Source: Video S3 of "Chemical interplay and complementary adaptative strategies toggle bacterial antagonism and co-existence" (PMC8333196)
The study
The authors grow colonies of two plant-beneficial soil bacteria, Pseudomonas chlororaphis PCL1606 (Pcl) and Bacillus amyloliquefaciens FZB42 (Bamy), side by side on agar and ask how secreted compounds and mutations shape their interaction over days.

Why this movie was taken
It pairs wild-type Pcl with Δbae, a Bamy mutant that cannot make the secondary metabolite bacillaene. The file order and linked text point to this movie; a similar movie pairs a Pcl mutant with wild-type Bamy, and no label in the frames tells them apart. Single panel, greyscale transmitted light (DIC brightfield, 4x, inverted microscope, stitched tiles, 28°C, King's B medium); no fluorescent marker. The sides are not labelled; in the paper's colony photographs Bamy is on the left and Pcl on the right, so this is probably the layout here. The printed clock (apparently h:min) runs from 00:30 to 74:00, about 30 min per frame. Scale bar probably 2 mm, as in the matching figure.

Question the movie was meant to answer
How do the two colonies and their facing edges change over time when the Bacillus cannot make bacillaene?

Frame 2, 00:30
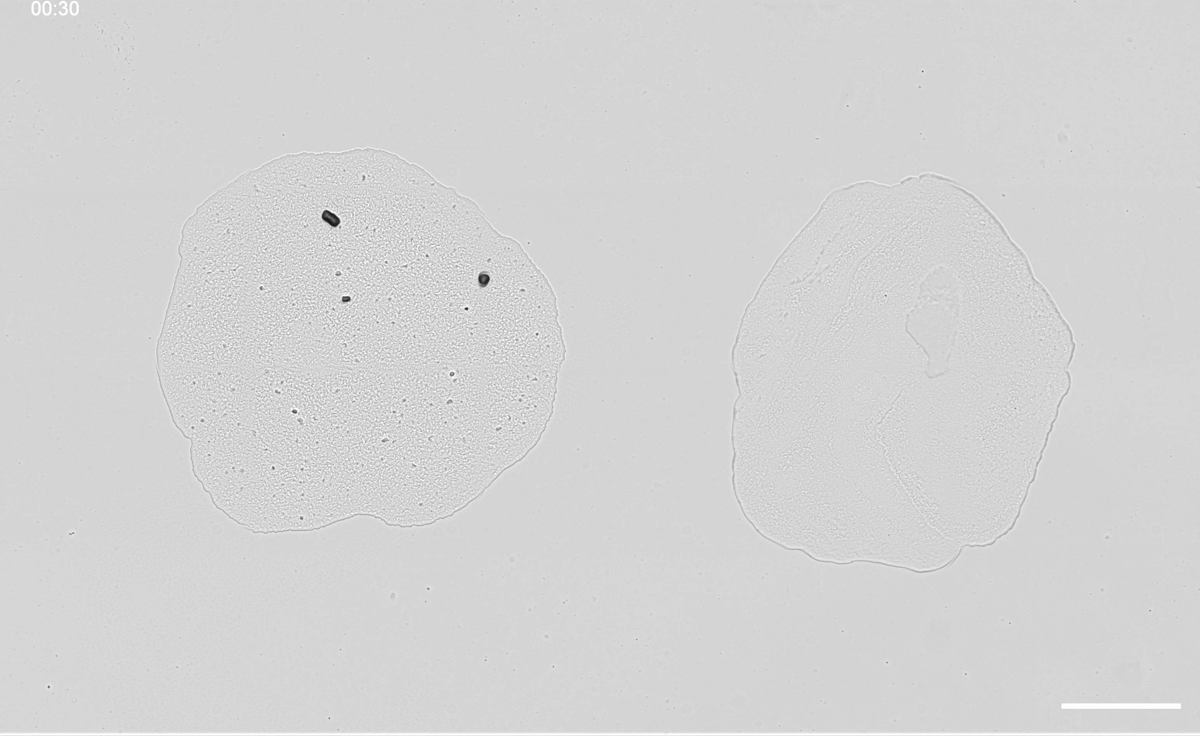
Two soil bacteria have just been spotted side by side, and neither has yet built a thick colony. Each spot is a thin film of cells left by a drying drop, nearly as transparent as the bare agar, with an uneven margin that records where the liquid settled rather than where cells have grown. The left film, probably Δbae *Bacillus*, has a fine grain consistent with a sparse layer of cells or small clumps. The smoother one is probably *Pseudomonas*.

From other work, both species divide on the nutrient medium, pile up, embed themselves in extracellular matrix and spread from their edges. *Bacillus* can also turn starved cells into resistant spores. Both release small molecules that diffuse through agar, so they can affect each other before touching. *Pseudomonas* makes antimicrobials; *Bacillus* normally makes bacillaene, a polyketide that blocks bacterial protein synthesis. The mutant lacks that one compound but probably keeps other lipopeptides and polyketides.

Cell-free agar, nearly 3 mm wide if the bar is 2 mm, still separates the facing edges, which look no different from the outer ones. No interaction is visible yet. The test is whether, without bacillaene, *Bacillus* can hold its edge or *Pseudomonas* advances into it.

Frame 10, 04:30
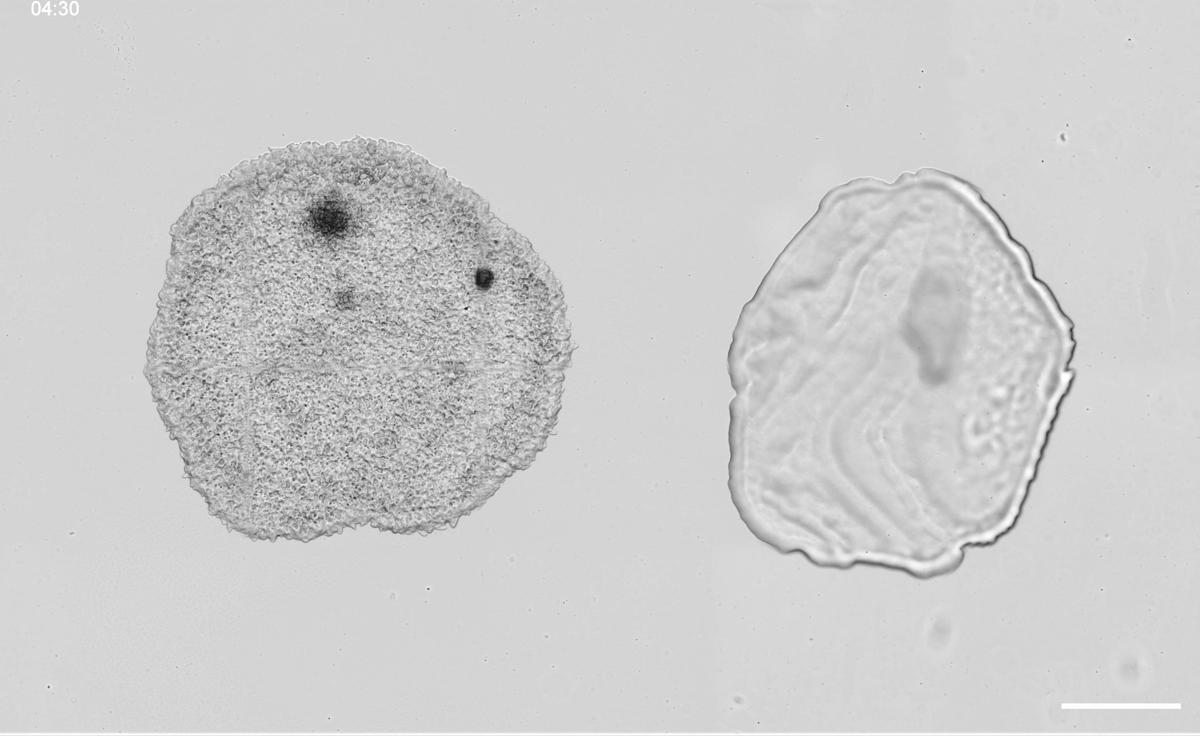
Both populations have left lag and are multiplying, but mainly by filling and thickening their own spots. In the probable *Bacillus*, scattered clumps enlarge by about 2 h, first becoming crowded along the margin, where cells were probably left denser by drying and meet less competition for nutrients. By 4 h they have merged into an almost continuous, rough mat. *Bacillus* daughters often stay linked in chains, which probably explains this texture and the small lobes now pushing out from the margin, by 0.1 to 0.2 mm.

The probable *Pseudomonas* instead builds a smooth, strongly refracting layer, with ridges roughly following old drying lines. Its separate cells and wet matrix probably even out the surface. Its margin has sharpened and thickened but hardly moved.

The gap has narrowed only slightly. The *Bacillus* facing edge advances about as its other edges do, so neither inhibition nor attraction is evident, although diffusing compounds could already be present.

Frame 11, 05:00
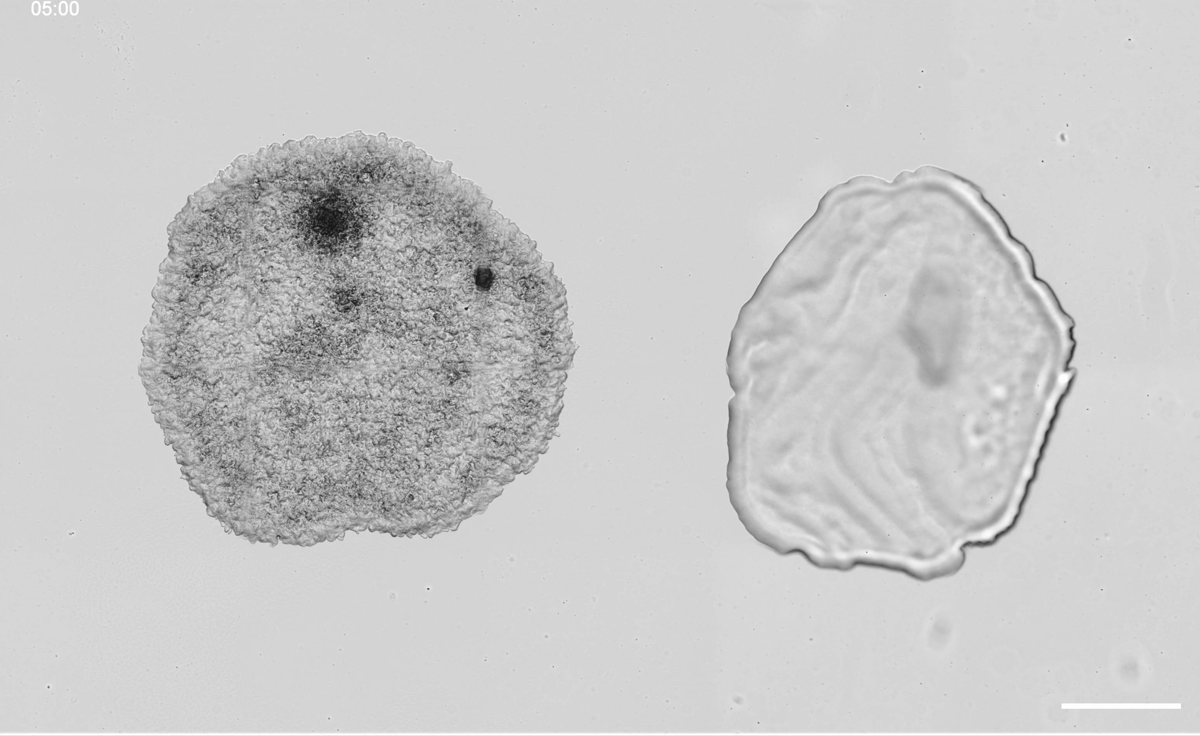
The probable Δbae *Bacillus* is moving from covering its spot to building upward. The small pits that still separated clumps at 04:30 have closed, and the surface is now a continuous, crumpled mat. Dark patches appear across it, and the largest older one spreads outward. These are probably places where stacked cells scatter more light, seeded where the drop left more cells. Chains of dividing cells held by neighbours and agar could buckle and pile up this way, though a slight focus change may add contrast. Half an hour is probably too soon for sporulation to explain the darkening.

The rim stays paler and thinner, with rounder lobes, and advances at most about 0.1 mm, so thickening outpaces spread.

The probable *Pseudomonas* barely moves its edge. Its ridges and bumps soften, as expected if new cells and wet matrix fill the hollows.

The *Bacillus* patches show no bias toward or away from the neighbour, so local cell density explains them better than a diffusing signal.

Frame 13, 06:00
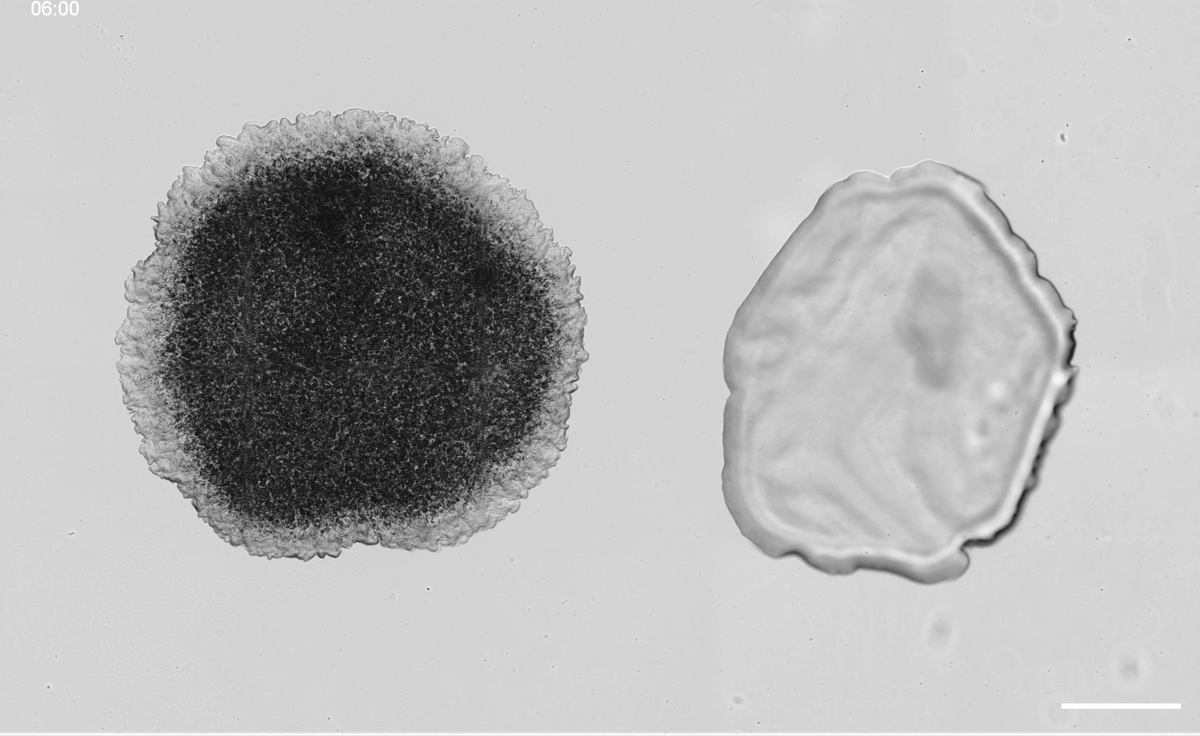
The probable Δbae *Bacillus* has turned from a mat into an opaque, multilayered colony within an hour. Darkening intensifies from many places at once by 05:30 and merges by 06:00, nearly swallowing the older patches, which supports local cell density as the trigger. Two or three divisions would probably push much of the mat past the thickness and roughness at which stacked chains, and perhaps early matrix, scatter most light out of the objective. This is too fast and widespread for spores or cell death.

The opaque area roughly fills the original spot. Outside it, a thin, pale rim of younger growth advances faster, by about 0.4 mm on the side away from *Pseudomonas* but 0.2 mm on the facing side. One other flank is equally slow, so this is not clear inhibition.

The probable *Pseudomonas* spreads at most about 0.1 mm, while its drying ridges keep fading and its edge broadens, as a fluid, thickening layer would. The two remain unconnected.

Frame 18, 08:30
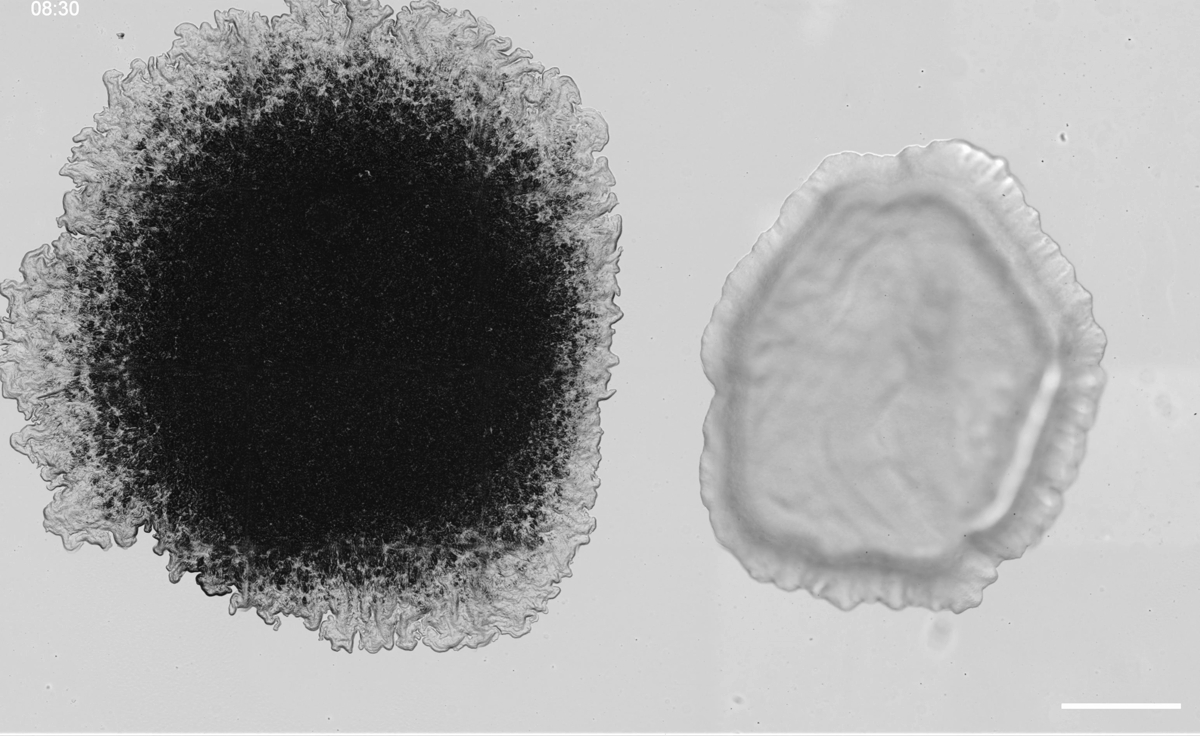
The probable Δbae *Bacillus* is now spreading strongly asymmetrically. Away from *Pseudomonas* its margin advances about 2 mm and speeds up slightly. The facing edge gains only 0.4 to 0.9 mm, least where the neighbour is nearest, and straightens; it still moves at about 0.5 mm/h just after 06:00, but after 07:30 it gains less than 0.1 mm. The slight lag that was ambiguous at 06:00 has become a near-arrest well before contact. A diffusing *Pseudomonas* antimicrobial probably contributes, though nutrient competition could do the same. One lower flank away from *Pseudomonas* also lags, so local agar conditions matter too.

The free edges' speed, approaching 1 mm/h, suggests more than simple piling up: probably daughter chains sliding outward on surfactant, perhaps with swimming cells. Behind this thin front, dark clumps thicken and join the opaque centre.

The probable *Pseudomonas* has begun spreading, adding a thin, radially creased rim about 0.3 to 0.6 mm wide, on its facing side only slightly narrower than elsewhere. The gap shrinks from roughly 2.1 to 1.3 mm at its narrowest, without contact.

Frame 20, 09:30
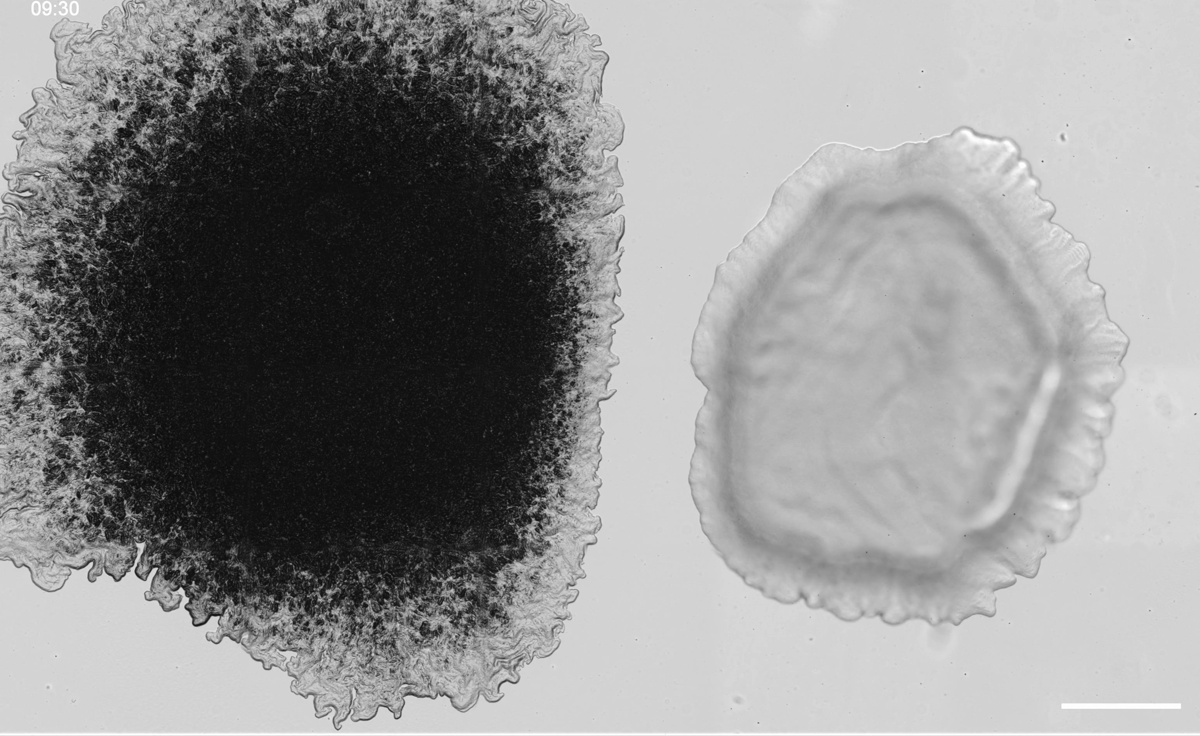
The probable Δbae *Bacillus* has almost stopped advancing toward its neighbour while the rest of the colony keeps expanding. Its lower edge pushes out another 1.3 mm or so at a steady pace and its far side leaves the view, but most of the facing edge moves less than 0.1 mm, with up to about 0.25 mm at its upper end. The slow flank away from *Pseudomonas* still gains about 0.5 mm, its lobes splitting along narrow clefts, so local agar conditions alone explain the stall less well. The facing rim also stops thickening, so its cells are probably no longer multiplying there, not just failing to spread. A diffusing antimicrobial or shared nutrient depletion would fit.

The probable *Pseudomonas* spreads about 0.3 to 0.4 mm on its far side but only about 0.15 mm toward *Bacillus*. Its upper and lower edges are just as slow, at 0.1 to 0.2 mm, so the fast far side may reflect local wetness rather than any restraint by *Bacillus*. The gap is still open, at roughly 1.1 to 1.2 mm.

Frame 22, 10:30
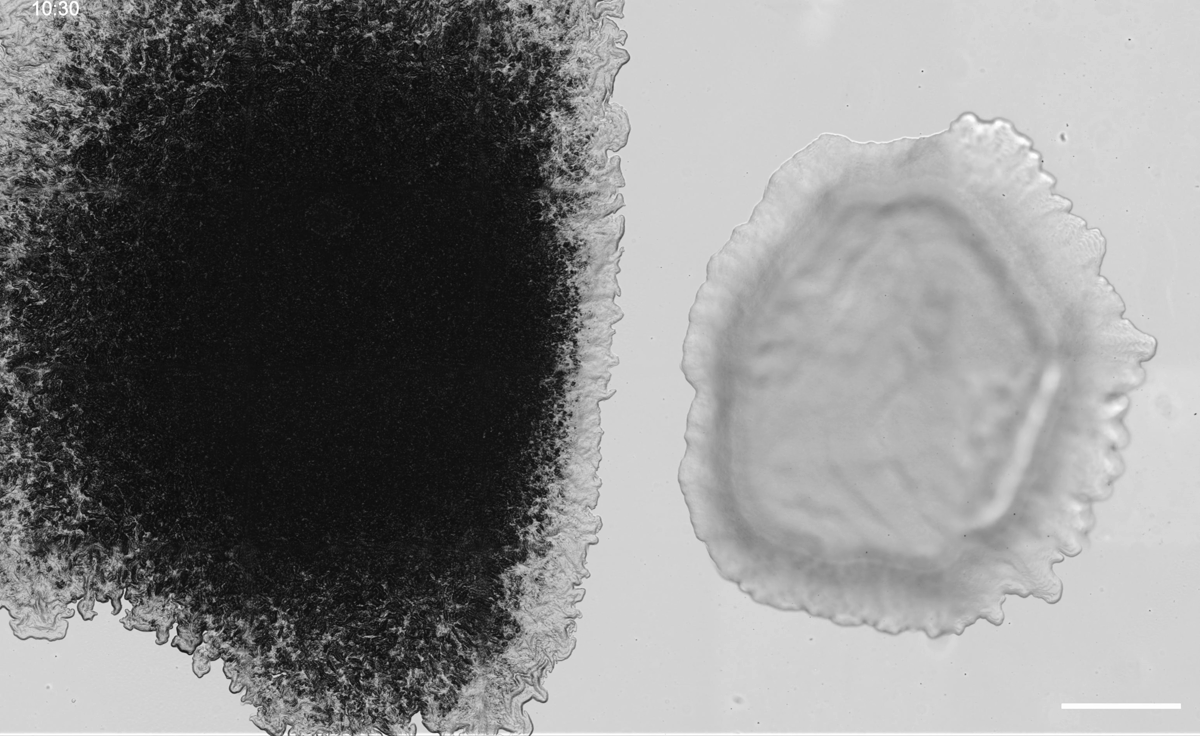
The probable Δbae *Bacillus* facing *Pseudomonas* is not only arrested but starting to lose biomass in its thin rim. Most of that edge gains under 0.1 mm in the hour, with about 0.25 mm only toward its lower end, where the neighbour is farther away. Where *Pseudomonas* is nearest, the rim pales by roughly a third and its texture softens, while toward the ends of the facing edge it keeps its contrast or thickens. A focus change should affect the whole rim alike, so local lysis, dispersal or shrinkage of cells is more likely, under a diffusing antimicrobial or perhaps local starvation. The opaque zone behind hardly moves, leaving a pale rim roughly 0.5 to 1 mm wide, while elsewhere the dark, multilayered growth pushes out about a millimetre.

The slow flank away from *Pseudomonas* now gains 0.5 to 0.8 mm, its lobes merging across the older clefts, so its lag looks like a local, temporary hindrance.

The probable *Pseudomonas* extends 0.3 to 0.5 mm on its far side, in finger-like lobes, and under 0.2 mm toward *Bacillus*, with upper and lower edges about as slow. The gap is about 1 mm and still cell-free at this magnification.

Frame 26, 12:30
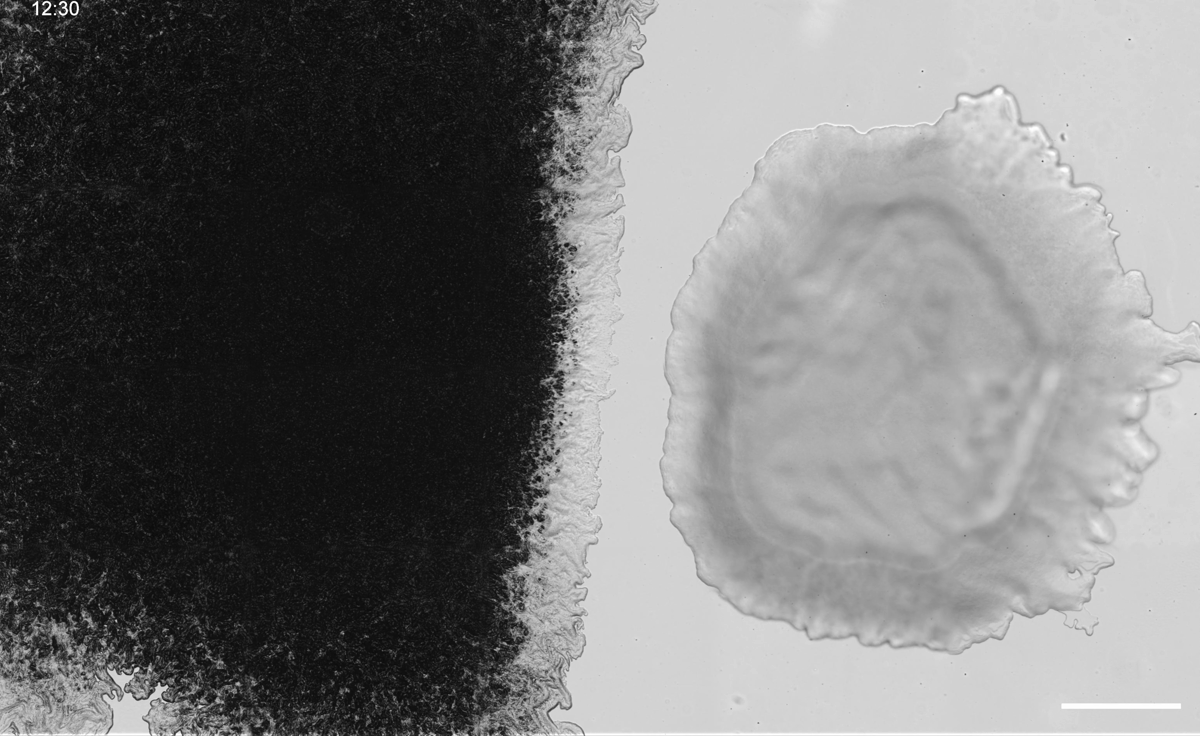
The probable Δbae *Bacillus* is now losing its facing rim where *Pseudomonas* is nearest, while the probable *Pseudomonas* keeps coming. That edge gains nothing measurable in two hours. The nearest stretch of rim steadily pales until only a faint sheet and outline remain, whereas both ends of the facing edge, farther from the neighbour, are still dense. The opaque growth behind draws back by 0.1 to 0.3 mm. Lysis or dispersal now explains the rim better than stalled growth alone, and its dependence on distance fits a rising dose of a diffusing antimicrobial; starvation remains possible. Away from *Pseudomonas*, the lower flank still advances about 0.7 to 0.8 mm/h and fills its old bay, so the colony as a whole stays vigorous.

*Pseudomonas* advances about 0.3 to 0.4 mm toward *Bacillus*, as on its lower edge, and this alone narrows the gap to about 0.8 to 0.9 mm. On its far side, one narrow finger runs out of view by about 12:00, probably cells carried or swarming in a wet, surfactant-rich film.

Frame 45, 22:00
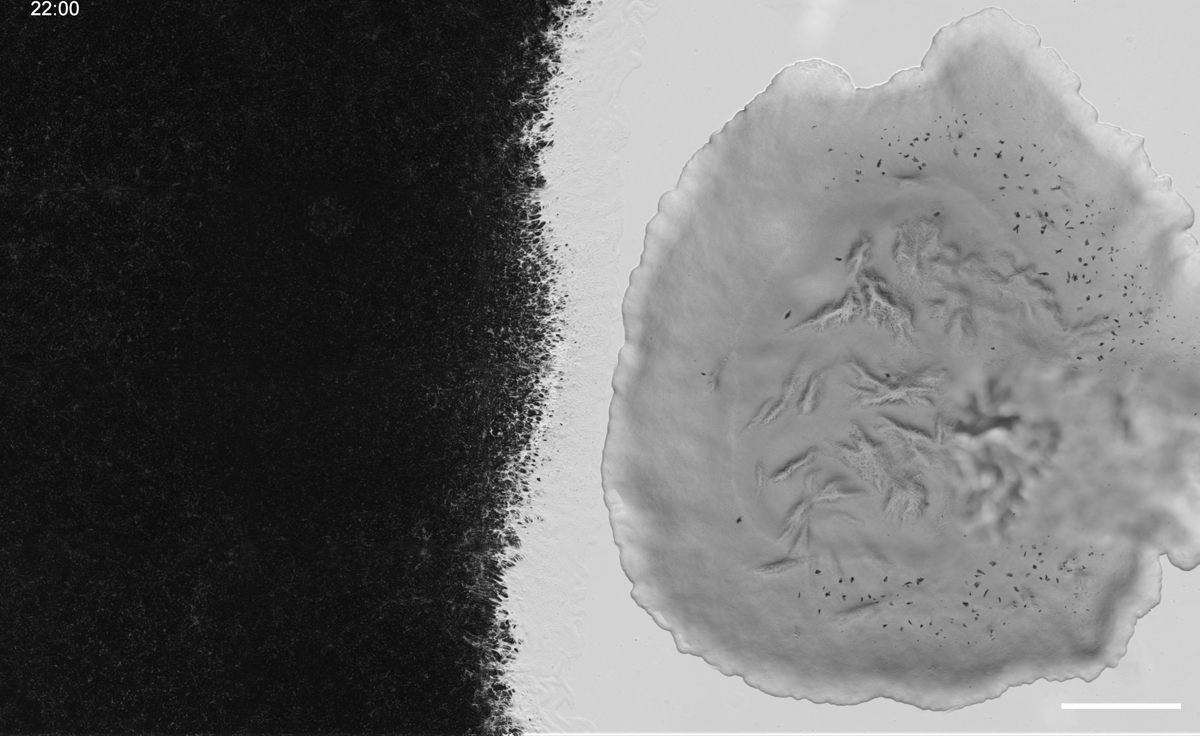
The probable Δbae *Bacillus* finishes losing its facing rim, and the loss now begins to enter the opaque zone, so the interaction looks destructive rather than merely inhibitory. The rim is down to faint traces by about 13:30 to 14:00 where *Pseudomonas* is nearest, by 16:00 to 18:00 on either side, and by 19:00 to 20:00 toward the ends. That order fits lysis by a diffusing antimicrobial building up with time and proximity; cells dispersing is also possible, and starvation alone fits less well. From about 15:00 the outer 0.5 to 0.7 mm of the opaque zone loosens into clumps and lets light through, along the whole facing border. Deeper growth stays opaque for now; thickness, matrix or spores may protect it.

The probable *Pseudomonas* steadily advances 0.7 to 1.1 mm into the gap, reaching the line of the vanished rim at its nearest point, so the loss precedes contact. Its centre wrinkles from about 15:30: the colony is no longer simply fluid but a cohesive sheet, probably matrix-bound, buckling as it grows. Dark specks appear around 17:00 and multiply in younger growth; they are possibly crystals or dense cell clusters.

